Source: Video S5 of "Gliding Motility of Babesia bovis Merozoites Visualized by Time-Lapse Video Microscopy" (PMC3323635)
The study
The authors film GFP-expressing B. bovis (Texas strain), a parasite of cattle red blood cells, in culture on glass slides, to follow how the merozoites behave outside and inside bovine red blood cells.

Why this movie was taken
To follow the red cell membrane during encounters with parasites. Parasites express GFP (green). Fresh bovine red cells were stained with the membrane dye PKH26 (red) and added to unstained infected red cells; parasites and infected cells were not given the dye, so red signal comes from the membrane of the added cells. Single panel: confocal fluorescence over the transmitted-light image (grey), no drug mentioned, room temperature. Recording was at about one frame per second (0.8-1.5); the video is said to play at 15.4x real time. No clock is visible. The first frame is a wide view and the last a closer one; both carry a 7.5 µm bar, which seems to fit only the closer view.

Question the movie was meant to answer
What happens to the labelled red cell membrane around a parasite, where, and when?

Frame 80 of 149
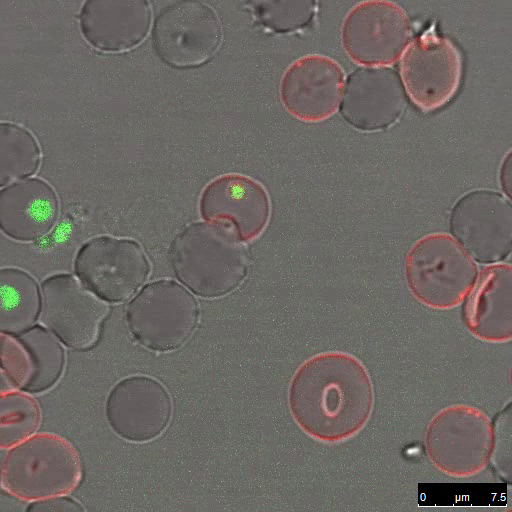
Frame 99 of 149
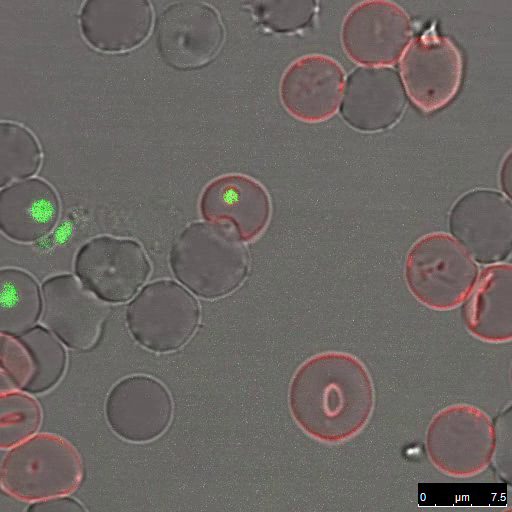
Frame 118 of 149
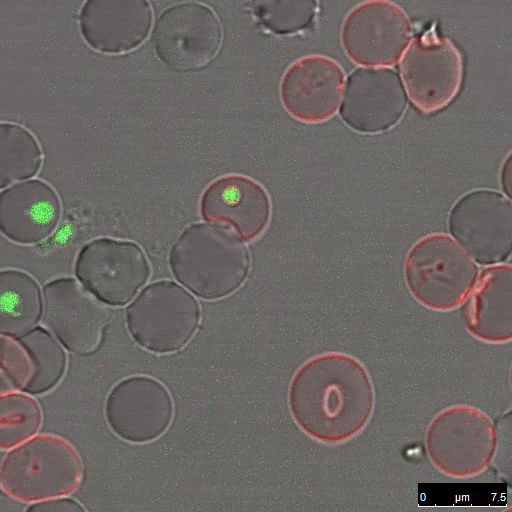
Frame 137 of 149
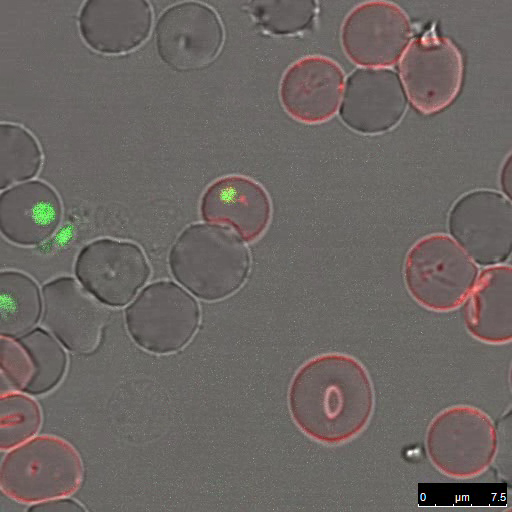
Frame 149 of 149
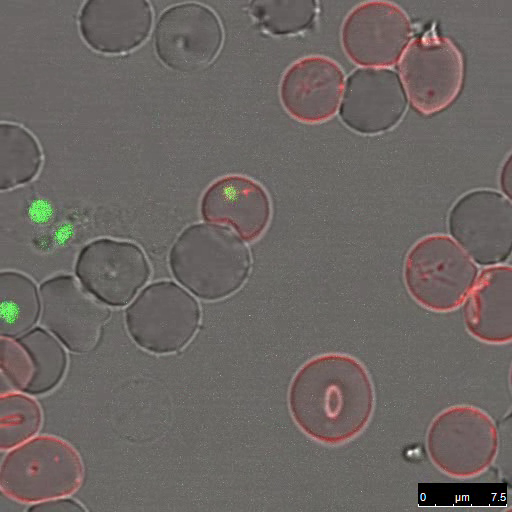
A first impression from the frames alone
A separate piece of dyed membrane appears beside the new parasite about 105 s after entry and then moves independently. Frames: a PKH26 spot absent at 118 is present at 119, lies against the parasite at times (136-137), is separate again at 140 and is a short streak at 149. The rim stays closed. PKH26 still overlaps the GFP, so most of the coat has not visibly gone. Established: Babesia loses its vacuole soon after entry, but how the membrane is discarded is poorly described. Inference: the vacuole may shed pieces rather than burst or dissolve all at once. A remnant of the entry neck coming into focus is the main alternative.

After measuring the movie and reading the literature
Red membrane dot beside new parasite, already reported
In one filmed cell, a few minutes after a cattle blood parasite entered, a clump of dyed host membrane appeared beside it; the clump is real, but the authors themselves reported it as a sign that the vacuole around the parasite breaks down.

Not tested: there is no z-stack, no second invasion filmed long enough and no vacuole marker, so this is one event in one cell and the clump's origin is inferred.

A Babesia bovis merozoite enters a red cell by pushing the cell's membrane inward, so it starts wrapped in host membrane. Only the added cells' membrane was dyed, so the wrap can be followed. The first reader saw a second dyed object beside the parasite at frame 119.

The object is there. Red excess beside the parasite averaged 32.3 (max 51) over frames 80-118, then reached 59, 86 and 95 at 119-121. With one detector for all cells, spots above threshold occur in 22 of 31 frames from 119 in the invaded cell, against 0-2 of 31 in seven dyed cells without a visible parasite; peak scores are 50.5 against 29.9. No cut, field-wide focus change or change in parasite area occurs there. The clump is lost at about 126-132 and 143-144 and returns elsewhere, so it moves through one optical section. The stated 105 s is wrong: the paper gives about 300 s.

The interpretation is partly supported. The rim round the parasite in transmitted light makes its largest one-frame fall at frame 119, and the red ring turns towards a disc. Both fit an opening vacuole. Against it, red on the parasite does not drop as the clump appears (8194 to 8790); the rim was weak in several earlier stretches while the coat was present; and green falls later, so the parasite may have moved along the axis. A clump made earlier that moved into view remains possible. Weaker mobile dots occur in an uninvaded dyed cell. 'Sheds pieces' goes beyond one clump.

The source paper already reports it: a strongly fluorescent dot appeared beside the parasite as the ring disappeared, marked in Fig. 5 and read as vacuole breakdown within minutes. A later B. bovis paper repeats this by citation. A B. divergens PKH26 study shows the dyed coat but no clump in the passages read. S3 and Fig. 4 show one entry with a coat and no clump, but for only about 80 s; S4 shows no visible dyed membrane.

What is left is small: the clump is mobile, and red stays on the parasite, which the text calls disappeared although Fig. 5 and this movie show it still there, altered.

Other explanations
1) Clump or entry-neck remnant made earlier that moved into the section at 119: about 25%. FOR: it leaves and re-enters the section later; a neck-like bridge to the rim is visible early (70 s panel); no z-stack. AGAINST: its arrival coincides with the largest one-frame fall of the rim. 2) Unrelated dye particle or internal vesicle: about 8%. FOR: an apparently uninvaded dyed cell at lower left has mobile red dots (a check picture), with the detector above 20 in 5 of 39 and 1 of 31 frames. AGAINST: those are weaker (max 29.9 against 50.5) and much less persistent (1 of 31 against 22 of 31 frames). 3) Noise, codec or bleed-through: under 2%; persists over many frames and has no green counterpart.

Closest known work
Nearest: PMC3323635 (source, opened), same event, same movie, same reading. Left over and not stated there: the dot's mobility, the one-frame rim fall, and red persisting on the parasite (the last visible in its own Fig. 5). PMC8379152 (opened, passages): B. bovis vacuole membrane ruptures a few minutes after invasion, citing the source paper. PMC6148197 (opened, Results from Fig. 2 and Discussion): B. divergens with PKH26, dyed coat around the parasite after entry; no separate clump or vacuole breakdown described in what was read. PMC3117698 (opened, passages): vacuole disappearance named as a piroplasm feature not yet fully described. PMC6789513 (opened; searched words not found). PMC8206130 (abstract only, not opened): malaria vacuole membrane formed mostly from red cell membrane; concerns formation.

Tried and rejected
Splice or repeated frame at 118-119: rejected. Whole-field focus jump: rejected. GFP leakage as source of the coat red: rejected. First dot search was confused by the cell rim and parasite edge, and raw spot peaks in control cells by rim and dimple membrane (medians 34-110); replaced by one detector and one threshold for all cells. That detector still gives low scores at the cell edge, including 22 of 39 pre-event frames above 15 in the invaded cell, so only the higher threshold is used. Weak rim as proof of an opened vacuole: rejected, since the rim was weak in earlier frames too. Second long-followed invasion in this movie: not found; the other merozoite attached to a dyed cell at upper left moved off by frames 15-18 and others leave the view as it zooms.

